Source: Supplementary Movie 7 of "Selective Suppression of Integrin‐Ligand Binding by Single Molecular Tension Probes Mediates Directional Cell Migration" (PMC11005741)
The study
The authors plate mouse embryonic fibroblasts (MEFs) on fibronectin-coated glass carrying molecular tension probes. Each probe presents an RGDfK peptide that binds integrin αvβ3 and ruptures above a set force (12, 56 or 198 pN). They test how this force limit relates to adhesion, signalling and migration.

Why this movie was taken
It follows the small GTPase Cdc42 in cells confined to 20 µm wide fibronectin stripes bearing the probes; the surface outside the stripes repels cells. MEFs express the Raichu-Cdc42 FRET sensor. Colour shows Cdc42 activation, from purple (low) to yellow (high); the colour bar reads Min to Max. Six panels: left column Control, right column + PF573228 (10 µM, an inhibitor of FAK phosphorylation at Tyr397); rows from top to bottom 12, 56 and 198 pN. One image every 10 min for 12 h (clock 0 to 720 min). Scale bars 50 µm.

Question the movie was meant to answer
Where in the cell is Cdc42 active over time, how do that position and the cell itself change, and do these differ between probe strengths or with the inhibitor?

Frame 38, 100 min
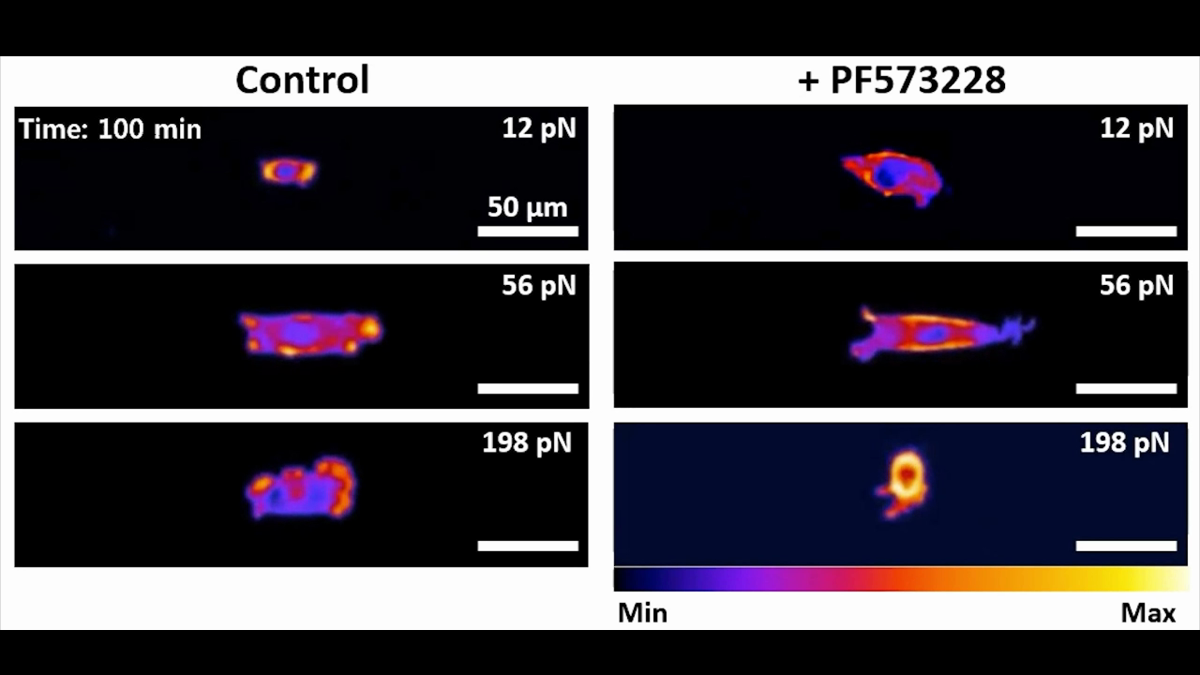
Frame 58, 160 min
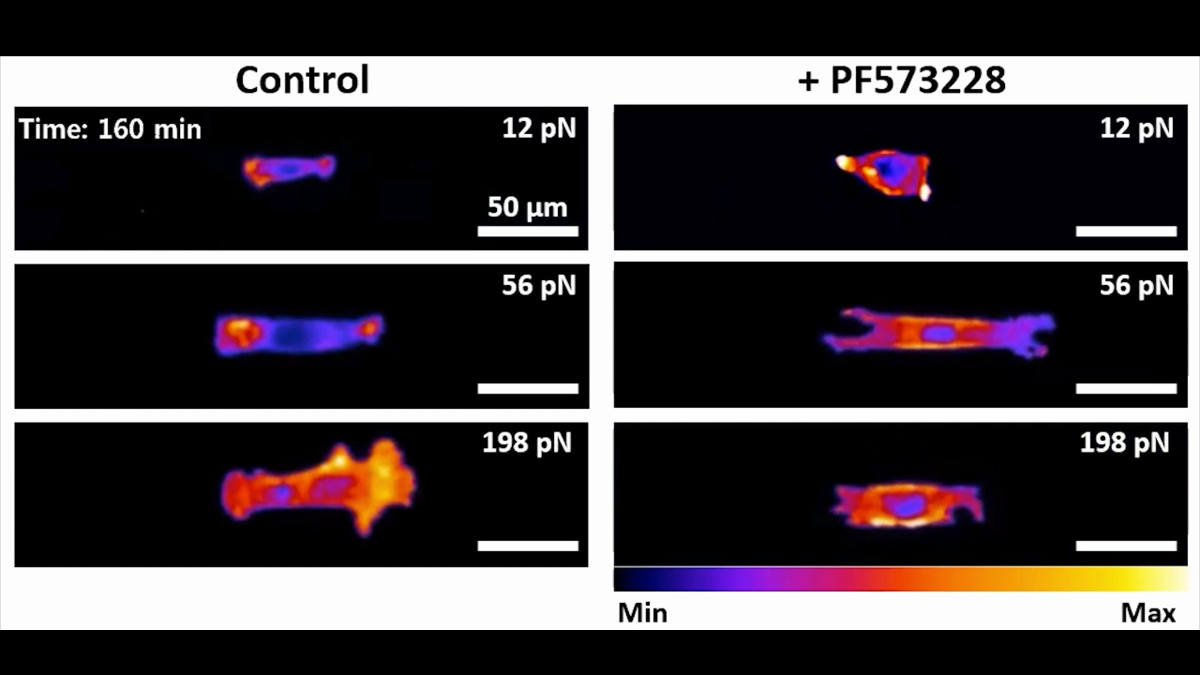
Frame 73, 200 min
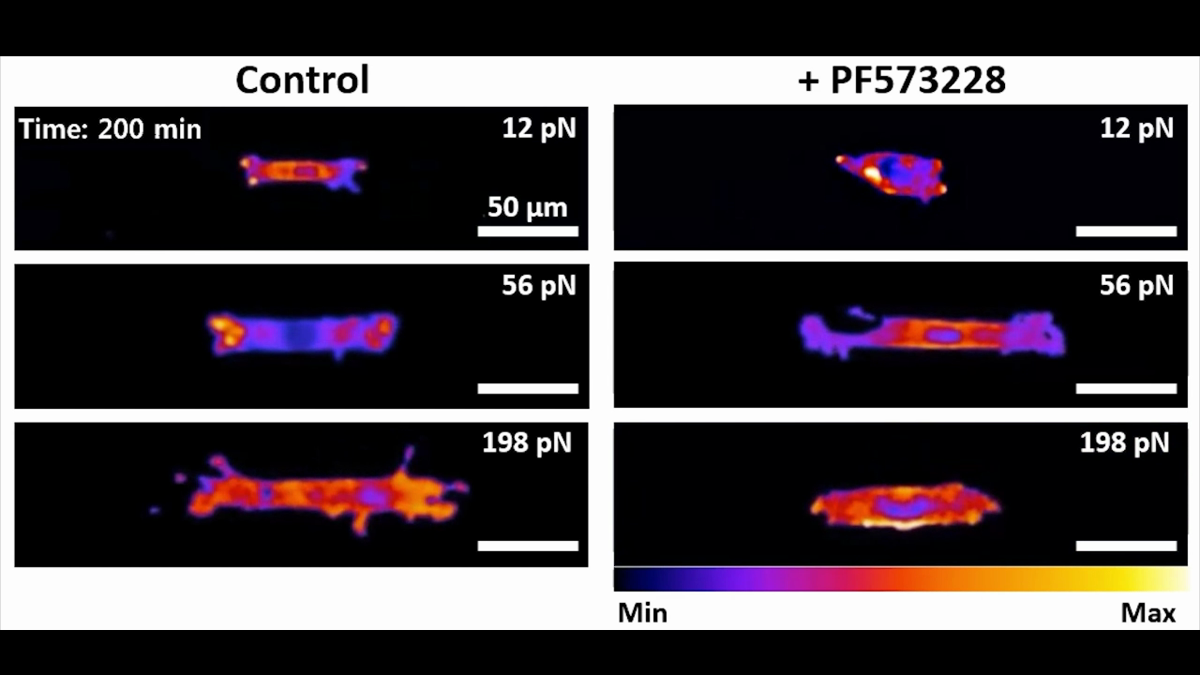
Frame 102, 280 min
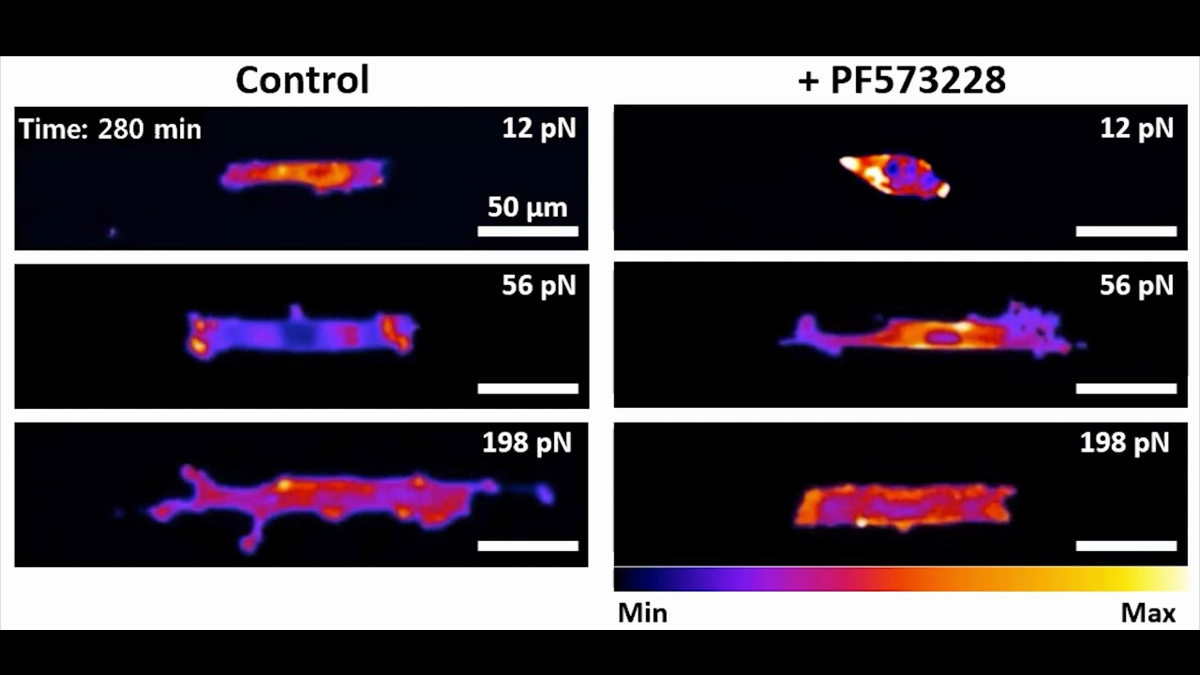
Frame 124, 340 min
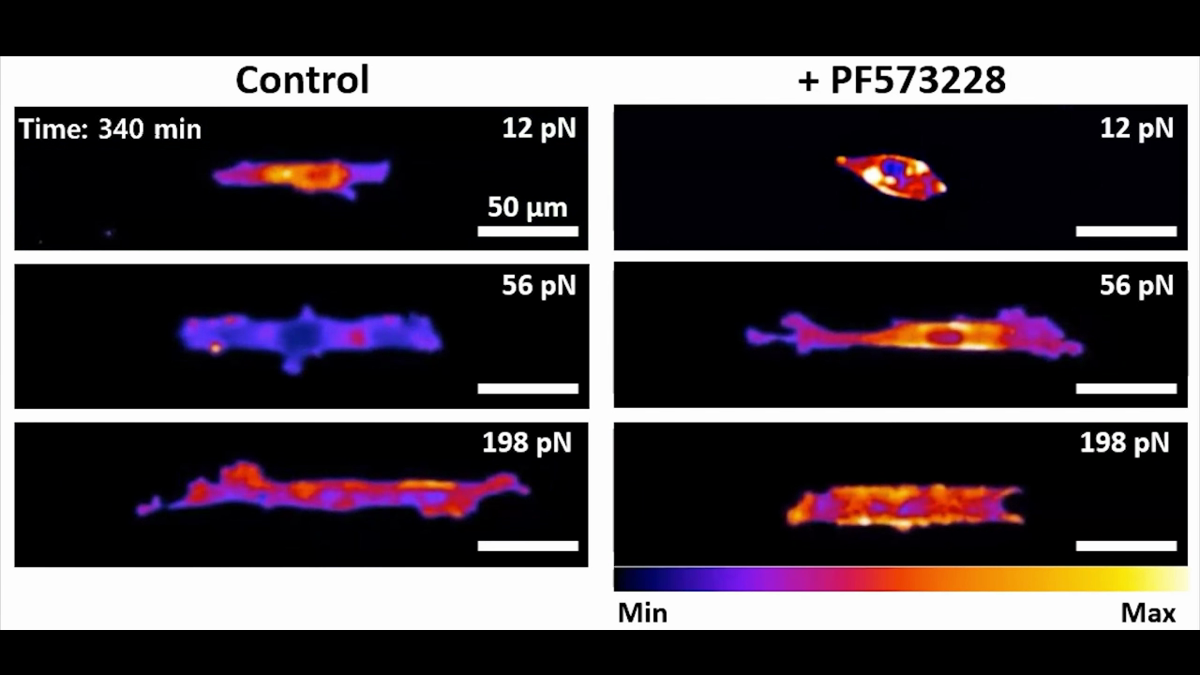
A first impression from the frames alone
Repeated alternation of active Cdc42 between the two ends of one fibroblast. Frames: one tip leads at 40-120 min, the other at 160-200 min, and activity is then nearly even or shared until 280 min. The second tip retains activity longer to 340 min, the first lights at 360-380 min, the second briefly at 400 min, the first at 500-520 min, the second at 540 min and the first at 560 min. Most episodes favour one tip, though both are sometimes active. Known: fission yeast shows anticorrelated Cdc42 oscillations between poles through competition with delayed negative feedback. Inference: a one-dimensional fibroblast may run a similar competition that persists for hours and later coexists with a stable internal direction. One cell sampled every 20 min cannot distinguish oscillation from random switching, and faster flicker would be aliased.

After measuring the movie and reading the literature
Cdc42 swaps cell ends, then flickers
In one of six filmed fibroblasts on sticky stripes, the main patch of active Cdc42 moved from one end to the other early on, was then shared, and later shrank to brief small spots whose order could not be told from chance.

What could not be tested comes first: one cell, 20 min between images, no raw channels, no perturbation. The cause of what follows is therefore unknown.

A fibroblast on a narrow stripe can push mainly at its two ends. The first reader saw active Cdc42 pass repeatedly between them in the 56 pN control cell and suggested a long-lived competition like that of fission yeast. The sequence of sides is real. The right end leads at 40-120 min and the left at 160-200; both share activity at 220-280 and the left leads at 300-320. Shorter bouts follow: right 360-380, left 400, right 480-520, left 540, right 560, left 640. Comparing ends within one image protects the sign from display scaling.

The episodes differ in kind. Early ones are broad patches of 46-155 square micrometres lasting three to five images. After 340 min they are spots of at most 44, and most images show none. Detrended correlation between ends is -0.72 at 40-320 min but -0.20 from 140 min and -0.13 from 220 min, neither significant. Allowing any window, the early result has p=0.029 in this cell and would not survive correction for six cells. Raw correlation is slightly positive, as both ends fade together. No period stands out (p=0.34), and late spots that never coincide are expected 63% of the time.

Against my reading, the late test is weak: alternation of modest size would be missed in half or more of trials, and after quiet gaps the side changed in 4 of 5 cases. The 12 pN + inhibitor cell gives a weak hint of the same by some scores. I favour one handoff during spreading followed by local flicker, with some late spots possibly ratio noise in thin tips. Competition for a shared resource is inference. Tip activity did not predict edge advance over the whole record.

The paper says Cdc42 sits at the front and plots its maximum averaged over more than 15 cells. In this cell the maximum jumps nearly the cell's length several times before settling mainly beside the nucleus, yet a straight fit still rises at 0.10 um/min. That is a caution from one cell; individual traces are not shown.

Out-of-phase or random activity at opposite ends is known in melanoma cells, by a PI3K readout, and oscillating spread cells on lanes are reviewed. What remains new is the Cdc42 readout in one fibroblast. No other opened movie can test repetition.

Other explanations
1. Sustained competition with delayed negative feedback, as in fission yeast (about 18%). For: whole-record r=-0.41; late order R, L, R, L, R, L; switching after 4 of 5 gaps. Against: no significant period; anticorrelation not significant once the first handoff is left out; 1 of 6 cells. Yeast models target 4-6 min periods, which 20 min images cannot follow.
2. Ratio or thickness artefact at narrow tips (about 15%, mainly after 340 min). For: late spots are small, on blunt or hooked ends (540, 560 min); acceptor and donor were excited at 488 and 405 nm and divided, so thin regions are noisy. Against: early patches cover 46-155 um2 over 3-5 images. Not testable without the raw channels.
3. Protrusion-retraction cycles with Cdc42 following them (about 7%). For: such cycles are known on 1D lanes; during the first handoff the more active end advanced more (40-120: right 13, left 9 um; 120-200: left 11, right 6.5 um). Against: at 280-320 the active left end advanced 2.5 um and the right 10.5; D against relative advance is -0.43 (n=14, 40-320 min) and -0.13 (n=34, whole record).

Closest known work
Nearest: PMC5436877 (opened), a model built on melanoma cells on fibronectin-coated post arrays with persistent, random or oscillatory lamellipodia at opposite ends, out of phase, read by PI3K hot spots. Same: two-ended competition, and a random class. Differs: cell type, PI3K readout, Rac/Rho model. Left as new: a Cdc42 sensor readout in one fibroblast on a stripe.
PMC11062138 (opened): review of 1D lanes with spread states whose two ends oscillate. Edges and nucleus, no Cdc42 sensor in the passages read.
PMC10881163 (opened): in MEFs and NIH3T3 active Cdc42 sits in dynamic nascent protrusions and is absent from retracting tails; no two-ended test in the passages read.
PMC7464287 (opened): fission yeast tip-to-tip anticorrelated Cdc42 oscillations, 4-6 min; other organism and time scale.
Abstract only: PMC7153896, pole-to-pole motion on short microlanes; PMC7380942, Rac1/Rho oscillations at the front; PMC4766498, sub-minute Rho GTPase fluctuation at fibroblast edges.

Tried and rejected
- Raw (not detrended) r is +0.06 by peak score and Spearman is +0.17, because both ends fade together; the negative result needs detrending.
- Partial correlation on whole-cell median gave -0.46 (56 pN control) and also -0.41 in 12 pN + inhibitor, whose circular-shift fraction was 0.03 (mean score). It was dropped because that median includes the tips; with the middle third 12 pN + inhibitor gives -0.07 (p=0.31) and 56 pN control -0.38 (p=0.012). A weaker second case is thus not ruled out: in 12 pN + inhibitor the detrended mean score gives -0.18 (p=0.085) from 140 min, and the side changes after 6 of 7 gaps.
- Spectra: no convincing period in any panel; 12 pN control reaches p=0.05 at 700 min, which is a trend over the record.
- The first power figure (98%, 35 images, noise 0.12) overstates sensitivity; see a check for shorter records.
- First mask cut the cell at the dark nucleus; replaced.
- The early window was chosen after seeing the data; the scan over windows gives p=0.029 in this cell.
- Movie 6 ends are too faint to track.

